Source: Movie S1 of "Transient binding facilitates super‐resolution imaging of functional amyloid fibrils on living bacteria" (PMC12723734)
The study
The authors test the dye Nile blue for fluorescence imaging of curli, the extracellular amyloid fibrils (mainly the protein CsgA) that E. coli makes in biofilms, on living cells.

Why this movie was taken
It is a subset of frames from the raw recording behind the paper's Figure 2, which was analysed by single-molecule localization and by pixel-wise intensity fluctuations. Curli-producing E. coli strain MC4100 was grown as a biofilm on agar, partly dispersed and placed on an agarose pad. Nile blue was in the pad and buffer at nanomolar concentration (the paper gives both 12 and 15 nM). The dye is dim in water and brighter in nonpolar surroundings such as amyloid. Single panel, greyscale: epifluorescence under 640 nm excitation; there is no phase-contrast channel or cell outline. Exposure 30 ms per frame, played at acquisition speed (33 frames per second); no clock is printed. Scale bar 2 µm.

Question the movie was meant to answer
Where does Nile blue signal appear in the field, how does it change from frame to frame, and can separate emitters be distinguished?

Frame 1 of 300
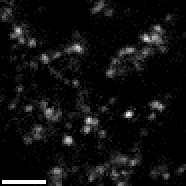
In a biofilm, E. coli MC4100 wraps itself in curli. From other work, cells export CsgA through the CsgG pore, and CsgB at the outer surface nucleates its polymerization into amyloid fibrils that support adhesion (PMC7304575). Nile blue should brighten when it leaves water for a nonpolar site on such a fibril. At nanomolar concentration only a small share of sites should be occupied at once, so binding, unbinding and bleaching could make individual emitters blink. The recording tests whether they do, on a timescale of tens of milliseconds.

In this first 30 ms exposure, the dye already occupies many sites, unevenly distributed. Some emitters stand alone as compact spots about 0.3 µm across at half maximum, near the blur expected of a point source, while others merge into clusters and short streaks where several molecules probably overlap. A faint thread over a micrometre long joins spots left of centre and may be a fibril bundle, thicker in the image than in reality. Large dye-poor areas could be cell bodies or empty space; without cell outlines I cannot tell. Nile blue might also enter membranes, so location alone does not prove curli binding, and one frame cannot show exchange.

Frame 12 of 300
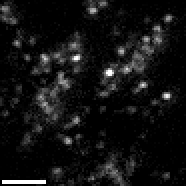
Over about 0.33 s, Nile blue redistributes among sites while the regions it favours largely persist, as expected if the fibres stay put and the dye exchanges or moves. An isolated bright emitter right of centre goes dark, and another appears nearer the right edge and remains lit across several exposures. At the lower end of the upper-right band, a site lit at first fades and brightens again at almost the same place. That could be a new molecule binding or the same one blinking. A spot lower left of centre stays lit in nearly every exposure, so apparent dwell times vary.

Along the upper-right band, emission switches between a continuous streak and separate spots. Diffuse patches elsewhere probably contain dye moving within one exposure, or overlapping emitters. The thread I called a possible fibril bundle did not stay intact, so it may instead trace a moving dye molecule. Returning signal supports preferred binding regions, but exchange in cell membranes could look similar.

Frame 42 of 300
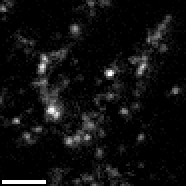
Nile blue keeps trading places on a largely fixed set of favoured sites over these 0.9 s, with no obvious overall loss of signal, so fresh dye probably replaces what leaves or bleaches. The bright central site dims early, appearing as two weaker spots, then shines again at almost the same position. That fits either rebinding or blinking of a retained molecule. The emitter near the right edge holds its place but falls to a little over half its brightness between frames 29 and 30, then stays lit near that level until it goes dark at frame 42. Two molecules closer than the optical resolution, lost in turn, would give such steps. By the end a spot lies about 0.4 µm away. Dye was briefly seen near there earlier, so this may be a neighbouring site rather than a hop.

Left of centre, a diffuse patch gives way to two compact spots, about 0.3 µm apart, that persist to the end. Dye there may have become less mobile, or fewer emitters overlap. The upper-right band stays populated while its streaks and spots rearrange, too quickly to be curli growth. These streaks could be dye moving along fibres or in membranes, or several occupied sites blurred together.

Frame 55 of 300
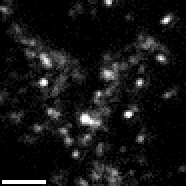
Nile blue keeps sampling the same scaffold, and over these 0.4 s its dwell times separate more clearly. A site below centre goes from diffuse signal to a compact spot at frame 45 and a brilliant one by frame 50, and stays so to the end. It is about 0.7 µm long with one brighter end, so it probably holds two or more dye molecules too close to resolve, although a molecule moving within an exposure could look similar.

On the left, a compact emitter shows at frame 46, is nearly lost over 47–48, and from 49 stays put and brightens, while the pair below it dims in place. The central site remains occupied but broadens as it weakens, and almost goes out at 54 before recovering.

Below and to its right, an emitter lights at frame 49 and flickers through the end. It lies within a few tens of nanometres of the emitter that shone in frame 1 and soon went dark, so dye returns to this spot after more than a second, presumably because a binding site remains there.

Faint dye repeatedly traces the upper-left and upper-right paths, and late on links the central site toward the new bright emitter. Such recurring tracks fit curli fibres, but cell edges remain possible.

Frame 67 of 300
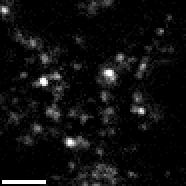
Nile blue now shows both abrupt single-emitter behaviour and diffuse occupancy of shared tracks. The brilliant site below centre loses its side arm first while its brighter end stays lit, which supports my reading of several overlapping emitters. That end remains bright through frame 66 and is nearly gone at frame 67, a loss within about one 30 ms exposure after roughly 0.65 s of emission. Unbinding, bleaching or a dark state could each cause this.

The central site collapses to a faint trace at frame 65, then shines again at almost the same place by frame 67, through rebinding or blinking. The compact left emitter has stayed lit in place since frame 49, about 0.55 s, at nearly constant brightness once settled.

Between that emitter and the pair below it, dye fills a streak about 1 µm long, then breaks into faint spots. A narrow branched path also appears at upper right. Such recurring paths probably mark a stable scaffold, such as curli bundles, but cell envelopes could still produce them.

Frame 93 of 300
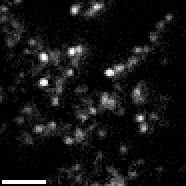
Nile blue now shows two behaviours side by side: a few molecules held firmly, and many moving or exchanging quickly around them. The left emitter is still lit in place about 1.4 s after it appeared. The site about 1.1 µm above it has held a steady, weaker signal since the first frame, and over frames 89–90 it steps up to nearly twice that level, as expected if a second molecule arrives within the same unresolved spot. The central site loses its side signal and dims by frame 76, then brightens as a single compact spot, so its neighbours probably left, bleached or went dark while one site was retained or refilled.

Below it, dye brightens sharply by frame 76 but is diffuse by frame 80, a much shorter stay. Along the upper-right band, dye passes from scattered patches to a beaded path nearly 4 µm long, joined to the central site. Repeated filling of this route strengthens the case for a fixed scaffold, probably a curli bundle, though a cell edge remains possible. A side branch seen at frame 89 breaks up by frame 93, too fast for fibril assembly or loss.

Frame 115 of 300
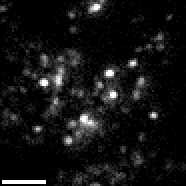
Nile blue continues to divide between strongly retained sites and fast-exchanging tracks, with no clear overall loss over about 0.7 s. The left emitter is lit throughout, about 2.1 s after it appeared, through one retained molecule or rapid refilling. Its upper neighbour steps down between frames 97 and 100, back to about the level it has kept since the first frame: a late arrival probably left, bleached or went dark while an earlier molecule stayed. Such paired steps reveal two emitters that the image cannot resolve. A new emitter appears about 1.1 µm along the upper-right band by frame 94 and holds, at a site lit briefly around frame 48, while the beaded path around it breaks up.

The topmost bright site nearly vanishes at frame 108, is already relit at 109 and is strong by 111, so rebinding or recovery from a dark state takes under 0.1 s. Toward the right, a faintly occupied site dims by frames 110–111, then lights sharply at 114.

Below the left emitter, dye fills a streak about 1.1 µm long, concentrates into an elongated spot by frame 104, then spreads again. Movement along a fibre or changing overlap between neighbouring sites could explain this. Refilled tracks favour a stable scaffold, but do not identify it as curli.

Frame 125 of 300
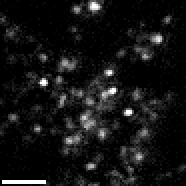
Nile blue on the curli-producing cells shows both capture at fixed sites and fast redistribution along shared tracks within 0.3 s. A new emitter below and right of centre starts dim at frame 117, looks elongated at 118, and is sharp and stationary from 120. A mobile molecule may have become held there, though a late arrival during the exposure fits too. It sits about 0.1 µm from the place lit in the first frames and again around frame 50, so this stretch of scaffold probably offers at least two separate sites. The left emitter has now stayed lit for about 2.4 s, and the central site also holds.

The compact spot just below the central site is lost by frame 117. Diffuse signal then fills a track almost 2 µm long toward the lower cluster, and two spots sharpen near the old site by 125.

At upper right, a bright spot at the band's far end becomes a streak at frame 123, then a spot about 1 µm closer to centre by 125. One molecule may have moved, but a weaker spot remains behind, so separate binding is equally possible. Such mobility could occur along curli or within membrane.

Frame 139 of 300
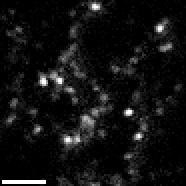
Nile blue now leaves two of its longest-used sites while other positions stay occupied, as expected for local exchange rather than loss of dye from the field. The central site, lit since frame 11, dims at frame 127, recovers, shines at 136 and is dark at 137, an abrupt end after about 3.8 s. A spot about 0.5 µm away is already bright at 136 alongside it, so these are two emitters and not one hopping. The left emitter's upper neighbour, lit since the first frame, goes dark by 131, about 3.9 s in.

The left emitter itself nearly goes out for one exposure, frame 129, and is back at full brightness at 130. That brief gap fits a dark state of a retained molecule or fast refilling. In other work, thioflavin T blinks while stably bound to amyloid (PMC11299178), so a gap need not mean unbinding. The emitter below and right of centre has held for about 0.6 s.

A spot at the right lights at frame 130, is dark at 132, is bright again at 134 and gone at 135, probably through rebinding or dark-state blinking. The upper-right band nearly empties at 134, then refills within 0.1 s.

Dye merges the lower cluster into a beaded streak almost 2 µm long at 130, then separates into distinct patches. By 139, narrow tracks border dark areas, which curli wrapping cells or cell envelopes could both explain.

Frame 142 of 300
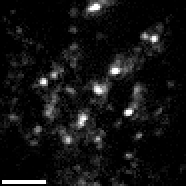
Nile blue refills the middle of the field within 90 ms, while its longest-held remaining sites barely change. Near the recently emptied central site, one weak spot brightens through frames 140 and 141 to a strong emitter by 142. Another, about 1.1 µm away at the inner end of the upper-right band, does much the same. A single molecule binding should take at most one partly lit exposure to reach full brightness, so these slower rises probably reflect several arrivals or mobile dye becoming held.

Above the stationary emitter below and right of centre, dye forms a compact spot by frame 141, then becomes a streak about 1 µm long reaching that emitter at 142. This could be a released molecule moving during the exposure, or new dye on the same path. The left site is still occupied about 2.9 s after it first lit, with only the single-exposure gap at frame 129, but its bright neighbour is lost by 141. Strong retention and rapid exchange thus coexist within a micrometre, on fibres or membrane.

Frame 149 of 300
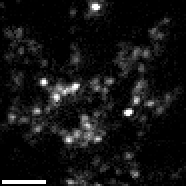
Nile blue shifts from concentrated sites to linked tracks within 0.2 s, which suggests a connected network of favoured sites more than isolated pockets. The two emitters that had brightened by frame 142 do not last: the one at the inner end of the upper-right band is gone by 144, while the central one broadens at 143 and leaves weak, diffuse signal. At 144 dye traces a faint arch from the left track to the central site. Signal then builds along its left part, and by 149 a bar over 1 µm long has a bright spot at each end. Mobile dye may have become held there, or several molecules arrived.

Nearby, the left site is still occupied about 3.1 s after it first lit, despite a partial dip at frame 146, and the emitter below and right of centre is lit after about 0.9 s. A right-hand spot is bright only in frames 146 and 147, so stays differ more than tenfold. At 148 the upper-right band shows roughly parallel tracks, which could be neighbouring curli bundles or two sides of a cell, keeping the envelope explanation open.

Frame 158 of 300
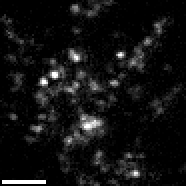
Nile blue loses two long-held emitters while new sites fill nearby, so exchange continues without emptying the field. The emitter below and right of centre shines at nearly constant brightness through frame 154 and is gone by 155, about 1.1 s after it appeared. This abrupt loss suggests a single molecule unbinding, bleaching or entering a dark state. The topmost site shows one half-bright exposure at 152 and is dark at 153, so its signal also ended abruptly, probably partway through an exposure.

The left site is still occupied about 3.4 s after it first lit. A second emitter appears about 0.6 µm from it by 151 and remains lit, so two emitters stay distinguishable near the diffraction limit. By contrast, the central region lights weakly at 152, brilliantly at 153, and is faint by 155.

Above it, dye spreads along a streak about 1 µm long at 155, then concentrates into a spot by 157, possibly a mobile molecule becoming held. The upper-left and upper-right tracks again sharpen into narrow beaded paths by 158. Their reuse supports a fixed scaffold, curli or cell envelope.

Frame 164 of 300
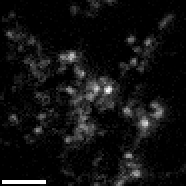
Nile blue finally leaves one of its most durable sites: the left emitter and its newer neighbour, 0.6 µm away, are both gone by frame 164. One drops to a faint trace at 162 while the other stays bright, then dims at 163 and disappears. These staggered losses show two independently switching emitters, not a shared change in focus or illumination. The left site's occupancy therefore ended about 3.5 s after it first lit, broken only by the near-dark exposure at frame 129, through bleaching, unbinding or a dark state of a retained molecule, or because refilling stopped. Its length is matched by the central site and the left emitter's upper neighbour, each lost after almost 4 s.

Dye meanwhile concentrates on the right: diffuse signal at 159 becomes a strong spot by 161, and a second site about 1 µm away lights at 162 and holds. The first spreads into a hook by 164, suggesting motion along a curved fibre or membrane, or overlapping neighbours.

The lower central cluster breaks into diffuse signal by 161, while a central emitter sharpens over 163–164 amid hazy dye. Local occupancy changes without emptying the field.

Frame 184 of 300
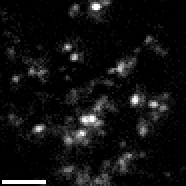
Nile blue drains from the middle of the field while other sites fill, over 0.6 s, so occupancy shifts locally on a scaffold that keeps its layout. The bright central emitter is gone by frame 167. Dye shines briefly at two nearby positions, at 171 and 174, but only weak patches and streaks remain from 177. Just below, the lower cluster brightens and rearranges repeatedly, ending with several strong, overlapping spots.

Fixed sites are clearest at the edges. The topmost site lights by 171, weakens at 177 and is brilliant by 184 at nearly the same place. The lower-left site is occupied at every checked moment but shines much brighter from 181, perhaps through a second molecule. Above centre, haze at 177 resolves into two emitters about 0.55 µm apart by 181, and both hold.

Along the upper-right band, dye appears at 167 as a row of separate spots about 3 µm long, then redistributes. Such ordered reuse fits a fibre bundle, but binding along a cell edge could look alike.

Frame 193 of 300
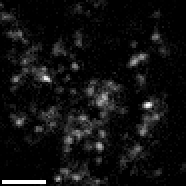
Nile blue leaves several of its strongest sites within 0.27 s and spreads over many weaker ones. One right-hand emitter vanishes between frames 187 and 188, and a brighter one beside it by 190; the topmost site drops at 189, and the lower-left site sinks over 187–190 to the level it held before frame 181, as if the extra molecule there had left. A shared focus or illumination change is unlikely, because a neighbour about 1 µm from the lower-left site lights by 189 and holds. Of the pair above centre, the upper emitter goes first, fading at 187 and gone by 188, while the lower stays lit through 191, amid diffuse dye, and is gone at 192.

The central region refills stepwise: haze at 187 resolves into adjacent spots by 189, one brightens at 190, another appears by 191, and by 193 the dye is diffuse again. This suggests several exchanging molecules, perhaps briefly slowed at fixed sites. The lower cluster meanwhile loses its brilliance, and at 191 dye traces a straight, nearly 2 µm path with a bright end that breaks into patches by 193. Such a path could be a fibre bundle or a cell edge; the dye's motion cannot decide which.

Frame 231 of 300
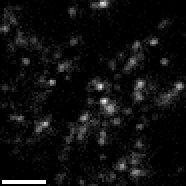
Nile blue is still being resupplied to the curli-producing biofilm about 7 s into the recording: over 1.15 s, sites empty and refill with no obvious overall loss. The topmost site, dim at frame 193, is brilliant at 199 and 206 and diffuse at 212; from 218 to 231 the bright dye there lies about 0.3 µm from its earlier position. This recurrence supports a lasting high-occupancy region with more than one site, although rebinding and blinking remain indistinguishable.

Left of centre, dye fills an elongated cluster by 206, keeps rearranging there through 218 and has largely left by 225. In the central region, haze gives way to compact emitters by 225. One remains at the same position at 231; a similar spot lit at 212 about 0.25 µm away was dark at 218, so these may be neighbouring sites.

The upper-right band goes from patches at 218 to a narrow path about 2.5 µm long at 225, then to separate spots. The dye's pattern changes while the route persists, as expected for exchange on a fibre bundle or cell envelope.

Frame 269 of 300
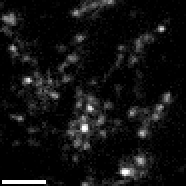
Nile blue keeps exchanging on routes that outlast any one pattern of occupancy, still with no clear overall loss after about 8 s. The lower-left site lit since the first frame brightens over 243–247 and then goes dark at 249, ending about 7.5 s of unbroken occupancy, probably by a succession of molecules. Another site about 0.9 µm farther left is lit at every checked moment, though weakly at frame 256, so one molecule may be dimming or others may be replacing it. A short track right of centre stays filled through 251 and empties at 252, while a site on the band at its upper end remains lit. The central region instead goes from compact spots to haze at 244, to a chain of emitters at 256, then largely empties while the cluster below fills around a brilliant emitter at 269.

The topmost site is diffuse at 250, two bright spots at 256, and a narrow streak about 1.7 µm long by 269. Dye also traces a faint thread beside the upper-right band and a beaded row nearly 2 µm long at the right. The thread lies roughly half a micrometre from the band, so the two could be separate curli bundles or opposite sides of one cell; exchange alone cannot decide.

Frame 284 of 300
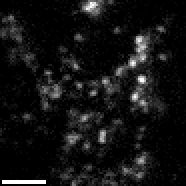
Nile blue shifts from the crowded lower cluster to the upper-right route over 0.45 s, again redistributing among sites without leaving the field. The cluster's brilliant emitter drops by about a third at frame 274, flickers amid its neighbours and is dark by 280, so it probably held more than one molecule. Just above it, a central site brightens over 269–274, stays sharp at 277 and is dark by 279, while a neighbour about 0.6 µm away remains lit until at least 279. These separate losses indicate distinct emitters. Below them, another emitter holds from 277 to 281, then elongates by 284, perhaps through motion or a second molecule.

The topmost site fades, then builds from 277 into a brilliant, broad patch at 284. Its width and gradual rise point to several molecules rather than one binding event. Along the upper-right band, dye passes from patches to a single strong spot at 277, then to a beaded chain about 2.5 µm long reaching toward the centre. This renewed filling fits many sites along a fixed curli bundle, though a cell envelope remains possible.

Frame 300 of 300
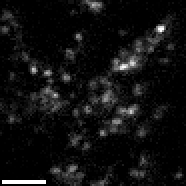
Nile blue is still binding and leaving at about 9 s, and the scaffold keeps its main routes with no obvious overall loss of signal. Over this last 0.48 s, a weak site at the far end of the upper-right band becomes brilliant by frame 292 and holds to the end. A site midway along it is lit at every checked moment, although a second bright spot joins it by 300. Left of centre, an emitter stays fixed from 287 to 292 and is gone by 295, while its neighbour about 0.6 µm away is lost sooner, so the two switch independently.

The left cluster goes from several spots at 292 to haze at 297, and a bent central track at 295 breaks into patches, probably through mobile or overlapping dye.

Separate emitters are therefore distinguishable where occupancy is sparse, but not in crowded regions. Repeated filling shows lasting preferred sites; identifying them as curli rather than cell envelope would need a curli-deficient control.

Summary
E. coli MC4100 builds a biofilm matrix that includes curli; from other work, secreted CsgA polymerizes from CsgB at the cell surface into these amyloid fibrils (PMC7304575). Nile blue brightens in nonpolar surroundings, so each spot reports dye that has found such a site. Over about 9 s, dye occupancy changed from one 30 ms exposure to the next, while favoured regions persisted, including the upper-right band and the topmost region. This fits fast dye exchange or movement on a scaffold that stays put; curli growth would be too slow. Some stays lasted two or a few exposures. One emitter below and right of centre lasted about 1.1 s (3.5–4.6 s); the central site (frames 11–136), the left site (to frame 162) and its upper neighbour (to frame 130) were each lit for about 3.5–4 s, and one lower-left site for 7.5 s, through retained molecules or rapid refilling. The left site nearly went out for one exposure, frame 129, and the topmost for one at 108; both relit within 0.1 s, through rebinding or blinking. Average signal wandered by about 15% but ended close to its starting level, so fresh dye probably replaced what bleached or left.

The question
The movie answers this partly. Nile blue appears as compact spots about 0.3 µm across, streaks and haze along recurring routes (compare the upper-right band in frames 1, 93 and 300). Spots appear, vanish, recur and rearrange within one to a few exposures; one relit at frame 49 within tens of nanometres of its place in frame 1. Separate emitters are clear where occupancy is sparse: two about 0.6 µm apart switched off independently at frames 162–164, and one vanished abruptly between 154 and 155. Brightness steps also reveal overlapping emitters: the left site's upper neighbour nearly doubled at 89–90, stepped back at 98–100 and went dark by 131. Crowded regions, such as the centre at 193 and the left cluster at 300, cannot be resolved by eye. The movie does not show that the scaffold is curli, because cell envelopes could give similar routes, nor does it separate unbinding from bleaching or dark states.

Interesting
1. Stays varied more than tenfold, sometimes between neighbouring sites (frames 117–164). Fibrils may offer binding pockets of different affinity, but in other work thioflavin T blinks while stably bound to amyloid (PMC11299178), so bright periods need not equal binding times. I am confident of the variation, not the cause. Measuring dwell times at several laser powers and dye concentrations, on purified CsgA fibrils and cells, would separate unbinding from bleaching and refilling.

2. Dye signal sometimes changed between streaks and compact spots (frames 117–125, 155–157), perhaps as molecules slid along fibres or diffused in membrane before being held. Confidence is low, because overlapping emitters could look alike; at frame 136 a spot that might have seemed a hop was already lit beside its neighbour. Shorter, stroboscopic exposures at lower dye concentration, with tracking in wild-type and csgA-deletion cells, would test it.

3. Narrow routes bordered dark areas (frame 139), and roughly parallel paths appeared at 148 and around 269. Curli may wrap cells unevenly, or the dye may outline envelopes. The routes' reuse is fairly certain; their identity is not. A membrane marker, labelled CsgA and a curli-deficient strain would decide.

